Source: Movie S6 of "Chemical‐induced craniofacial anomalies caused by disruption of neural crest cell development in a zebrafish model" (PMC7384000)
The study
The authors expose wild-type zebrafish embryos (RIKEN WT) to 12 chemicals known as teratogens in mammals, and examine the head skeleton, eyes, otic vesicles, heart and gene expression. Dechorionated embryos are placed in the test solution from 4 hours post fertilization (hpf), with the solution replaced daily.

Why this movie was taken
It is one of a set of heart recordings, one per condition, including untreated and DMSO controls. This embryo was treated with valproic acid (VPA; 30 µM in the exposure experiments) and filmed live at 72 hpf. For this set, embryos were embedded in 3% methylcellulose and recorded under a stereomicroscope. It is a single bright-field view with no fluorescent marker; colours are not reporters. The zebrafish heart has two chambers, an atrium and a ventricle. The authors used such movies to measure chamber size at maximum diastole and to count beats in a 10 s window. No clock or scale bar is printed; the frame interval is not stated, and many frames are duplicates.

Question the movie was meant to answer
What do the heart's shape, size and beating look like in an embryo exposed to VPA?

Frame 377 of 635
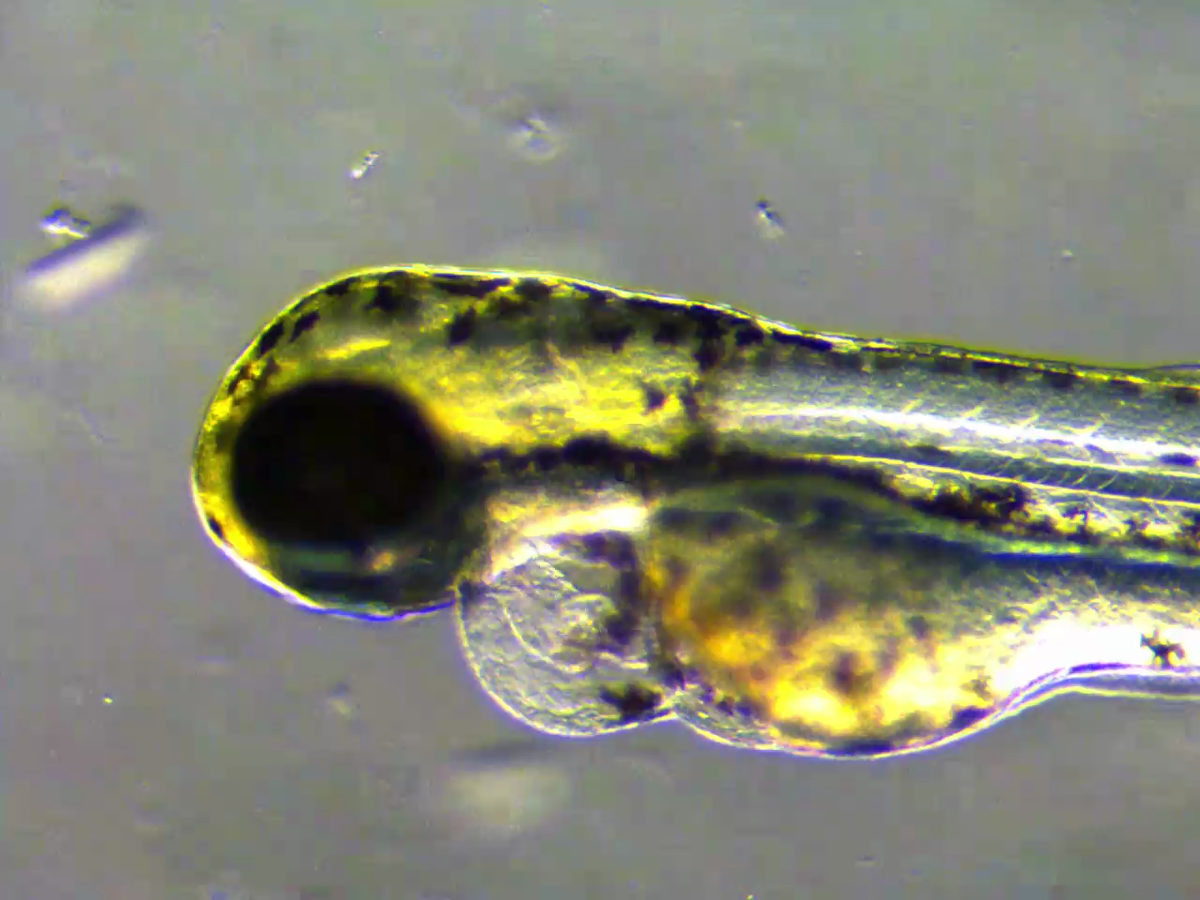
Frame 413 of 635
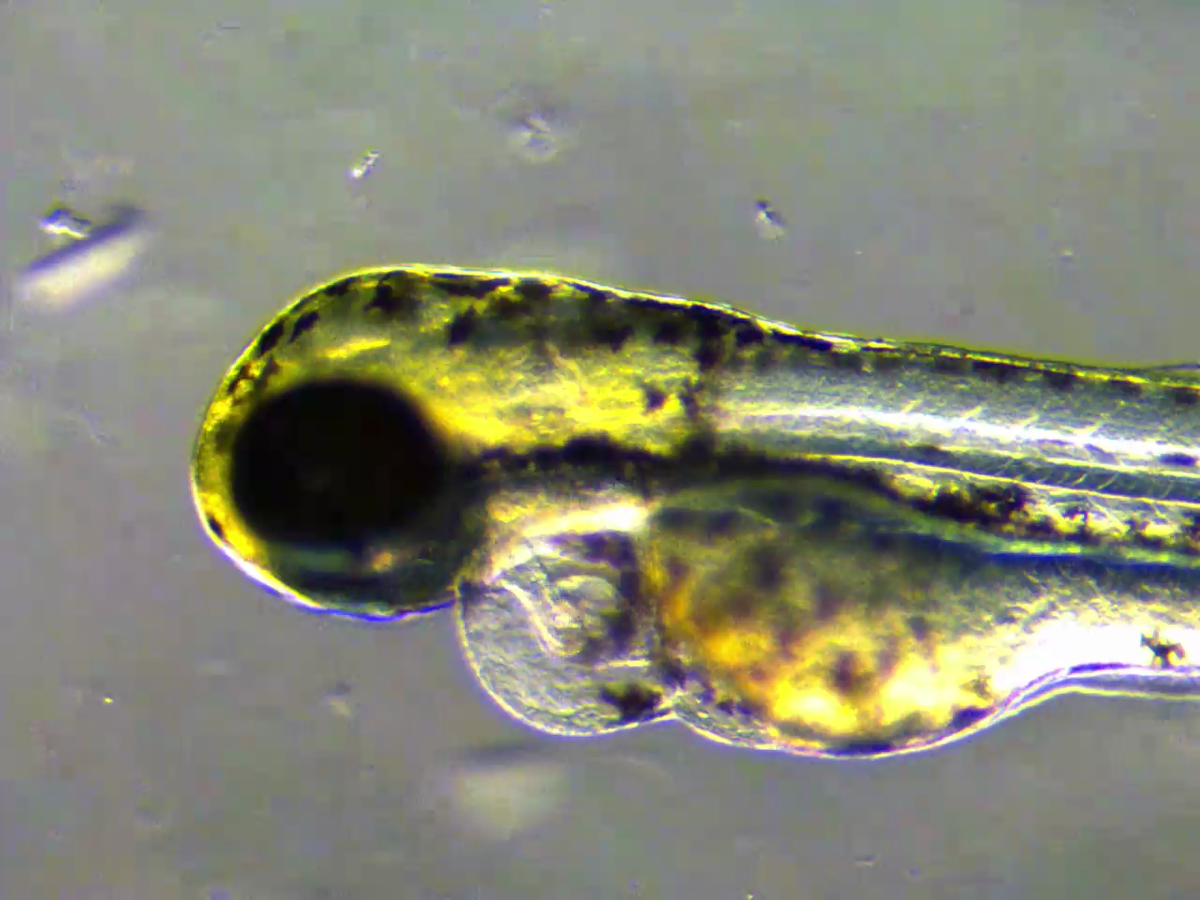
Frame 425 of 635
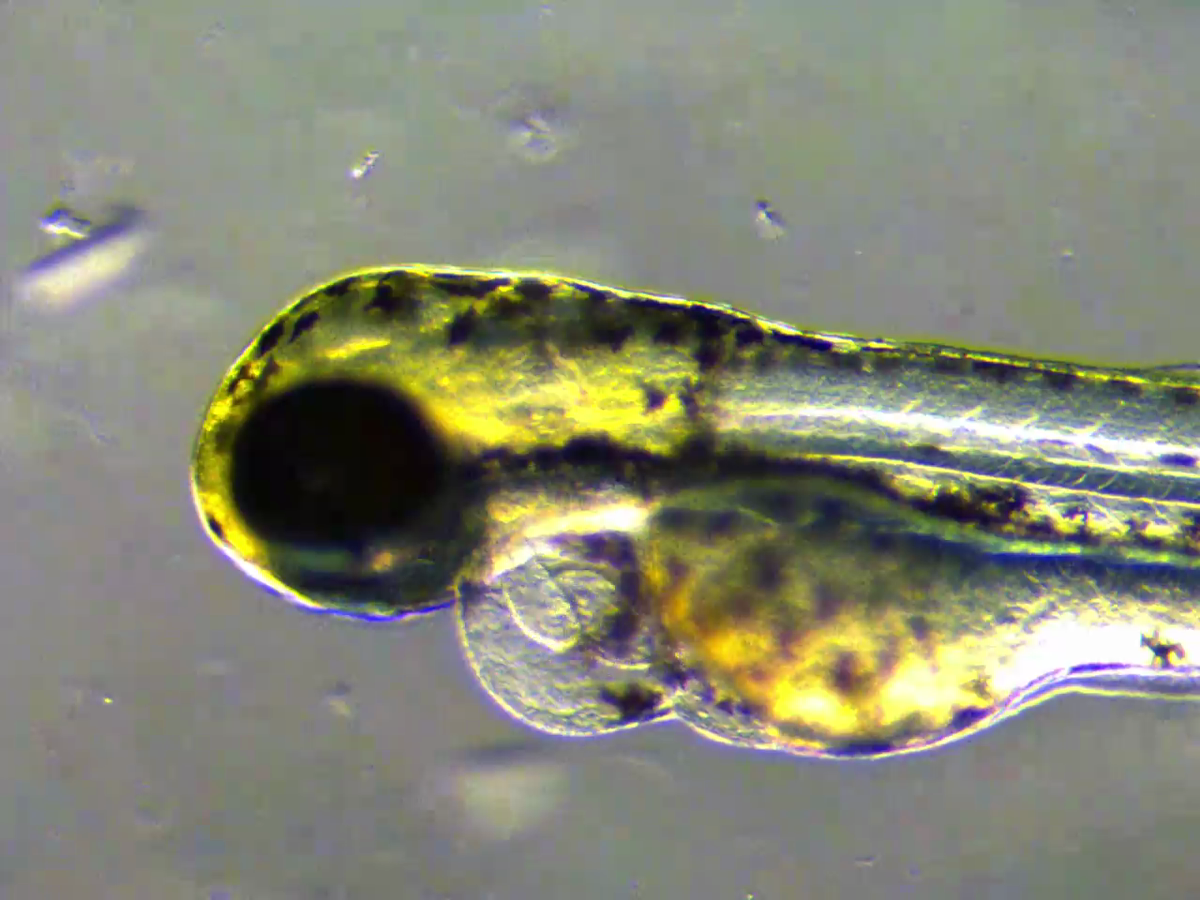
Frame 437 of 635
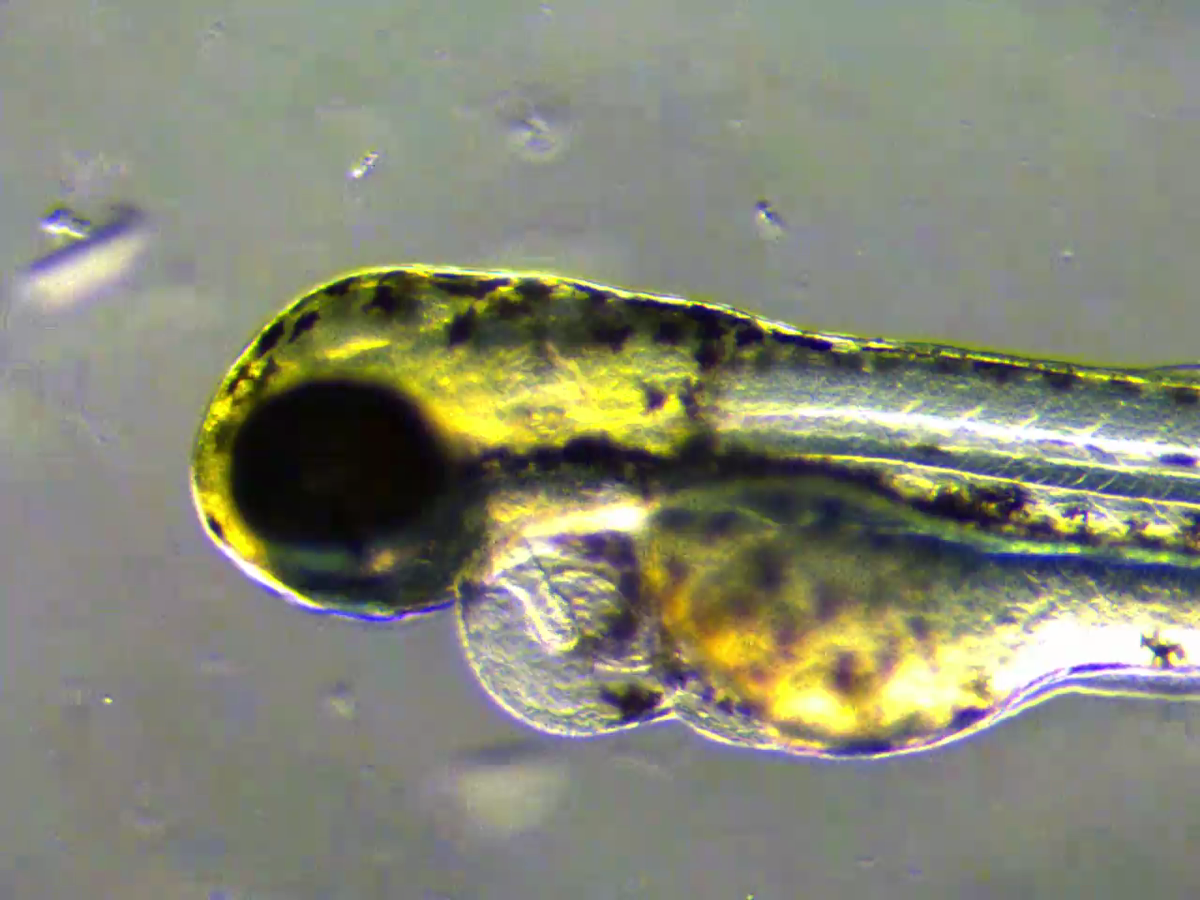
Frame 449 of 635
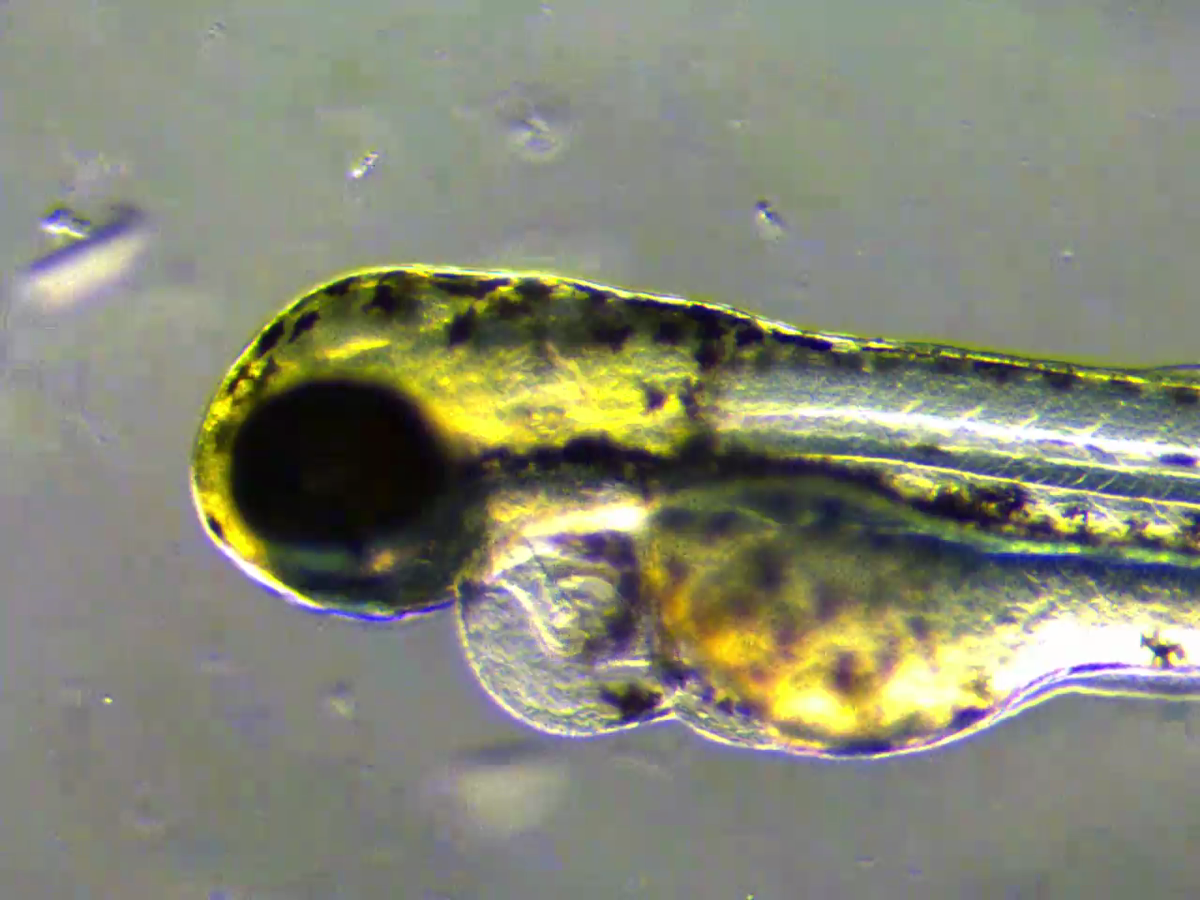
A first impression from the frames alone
Contracted atrium stays next to the ventricle's ventral tip, suggesting the atrioventricular canal lies there and looping is incomplete. Seen: at atrial systole (frames 381, 417, 451-453, 562, 635) the atrium collapses into a knot beside the ventral/yolk-facing end of the ventricle. It leaves a clear gap along the dorsal part of the ventricle's atrium-facing edge. Known: in a fully looped heart the inflow and outflow of the ventricle lie closer together and the apex is free. Inference: if the chambers stay joined only near the tip, the ventricle could be a nearly in-line segment, with outflow at one end and inflow at the other, even though the full chambers overlap side by side. The notes treat that end as a free tip and infer partial looping from overlap. The atrium could instead collapse ventrally because its venous inlet anchors it there.

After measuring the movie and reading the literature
Emptying atrium bunches behind ventricle each beat
In one drug-exposed zebrafish embryo the heart's receiving chamber empties into a knot against the rear of the pumping chamber on every beat, but the pumping chamber's tip appears to stay free beyond it, so the movie only hints at the weak heart looping that higher doses of valproic acid are already known to cause.

The missing tests come first. Whether this heart is under-looped needs the atrioventricular canal seen directly, in three dimensions, in several treated and control fish. These files offer one treated embryo in one side view, with no marker and no visible jet, so that question stays open.

What is seen is solid. In 18 of 18 beats of this valproic acid embryo, atrial contraction clears a space behind the dorsal ventricle. Texture in a fixed patch falls to 1.6-4.6 grey levels, from medians of 21-28 later in the cycle. The atrium bunches up against the ventral half of the ventricle's rear wall, returning to the same place within about 3 pixels. The patch is smoother than fluid elsewhere in the sac, so its identity as fluid is inferred.

Averaging frames by beat phase showed the seam between chambers running down the rear wall and fading before a closed, rounded tip. The knot's centre lies about 0.60 of the way from outflow to tip, with a jittered range of 0.45-0.75. The search window excluded a lower bright band, so it may lie nearer the tip. A low but not terminal canal fits best, as inference.

Three results limit this reading. In 2 of 2 controls the last atrial blood also sits at the ventro-anterior end, so a ventral end-point is not itself abnormal. Ventricular contraction starts on the tip side and reaches the outflow side about a fifth of a cycle later, in 16 beats, which suits an inlet at the tip as well as a low one. And the atrium is tethered at its venous side, where a wall is pulled up in atrial systole; that alone could draw it ventrally. What does differ is arrangement: in both controls the atrium lies dorsal to the ventricle and blood takes a folded path, while here the chambers lie one behind the other. Pigment prevents measuring this, and 3 other treated movies could not be scored.

The source paper reports enlarged chambers and slow beats, and Figure 8 draws what appears to be this embryo in line without discussing looping. Its chamber boundary seems too high for this one fish, because the lower lobe drawn as atrium contracts with the ventricle.

Weak or absent looping after higher-dose valproic acid is published, and unlooped, stretched hearts with oedema follow other chemicals. What remains new is a detail in one fish. The movement is confirmed; the in-line ventricle is not shown.

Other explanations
1. First reader's strong form, AV canal at the ventral tip and a nearly in-line ventricle (about 22%). For: ventral knot, lower bright band, tip-side-first wave. Against: closed free tip beyond the seam end, unless a near-terminal canal lies out of plane.
2. Normal looping, atrium tethered ventrally by its venous inlet and separated by oedema (about 20%). For: venous wall pulled with each atrial contraction; 2 of 2 control atria also end ventro-anteriorly. Against: controls show the atrium dorsal to the ventricle, VPA shows it behind; tilt of the embryo could add to this.
3. Chambers misassigned (about 2%): the lobes alternate, posterior emptying fills the anterior lobe, and the anterior lobe joins the outflow under the jaw.
4. Duplicate frames or compression (about 1%): rejected, since the gap recurs in 18 of 18 beats.

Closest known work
Nearest: PMC10565572 (opened). VPA at 0.5-1.0 mM copies the hdac1 mutant: chambers fail to form, looping absent or weak, oedema; tbx5 genes are candidate targets. Same drug and defect class; differs in a much higher dose and no beat-by-beat atrial position. What is left as new is only the position of the emptying atrium in one fish at about 30 uM.
PMC7870776 (opened): VPA pericardial oedema, LOEC 50 uM, EC50 90 uM at 120 h; the passages returned gave no looping measure.
PMC7566475 (opened): berberine gives no-loop and stretched hearts with oedema, and looping defects are said to have many triggers; different drug.
PMC8584950 (opened): hdac1 mutant has a small ventricle, unlike the enlarged heart reported here.
PMC8354640 (abstract only): chambers twist around the AV canal, tbx5a-dependent; genetic.

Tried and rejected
Numerical AV-to-outflow comparison of VPA with controls: dropped, because pigment hides control walls and the landmarks differ in kind. Scoring SA, MTX and WAF for the knot after phase averaging: too obscured. Most distal wall station (578,671): line tracking failed, so the true tip was never timed. Seam kymograph: not clear enough to fix the AV position numerically. Spectral beat finding gave spurious long periods in two movies; redone with a bounded band. Redness of the VPA heart as a blood tracer: its temporal range is contaminated by moving edges, so no claim.

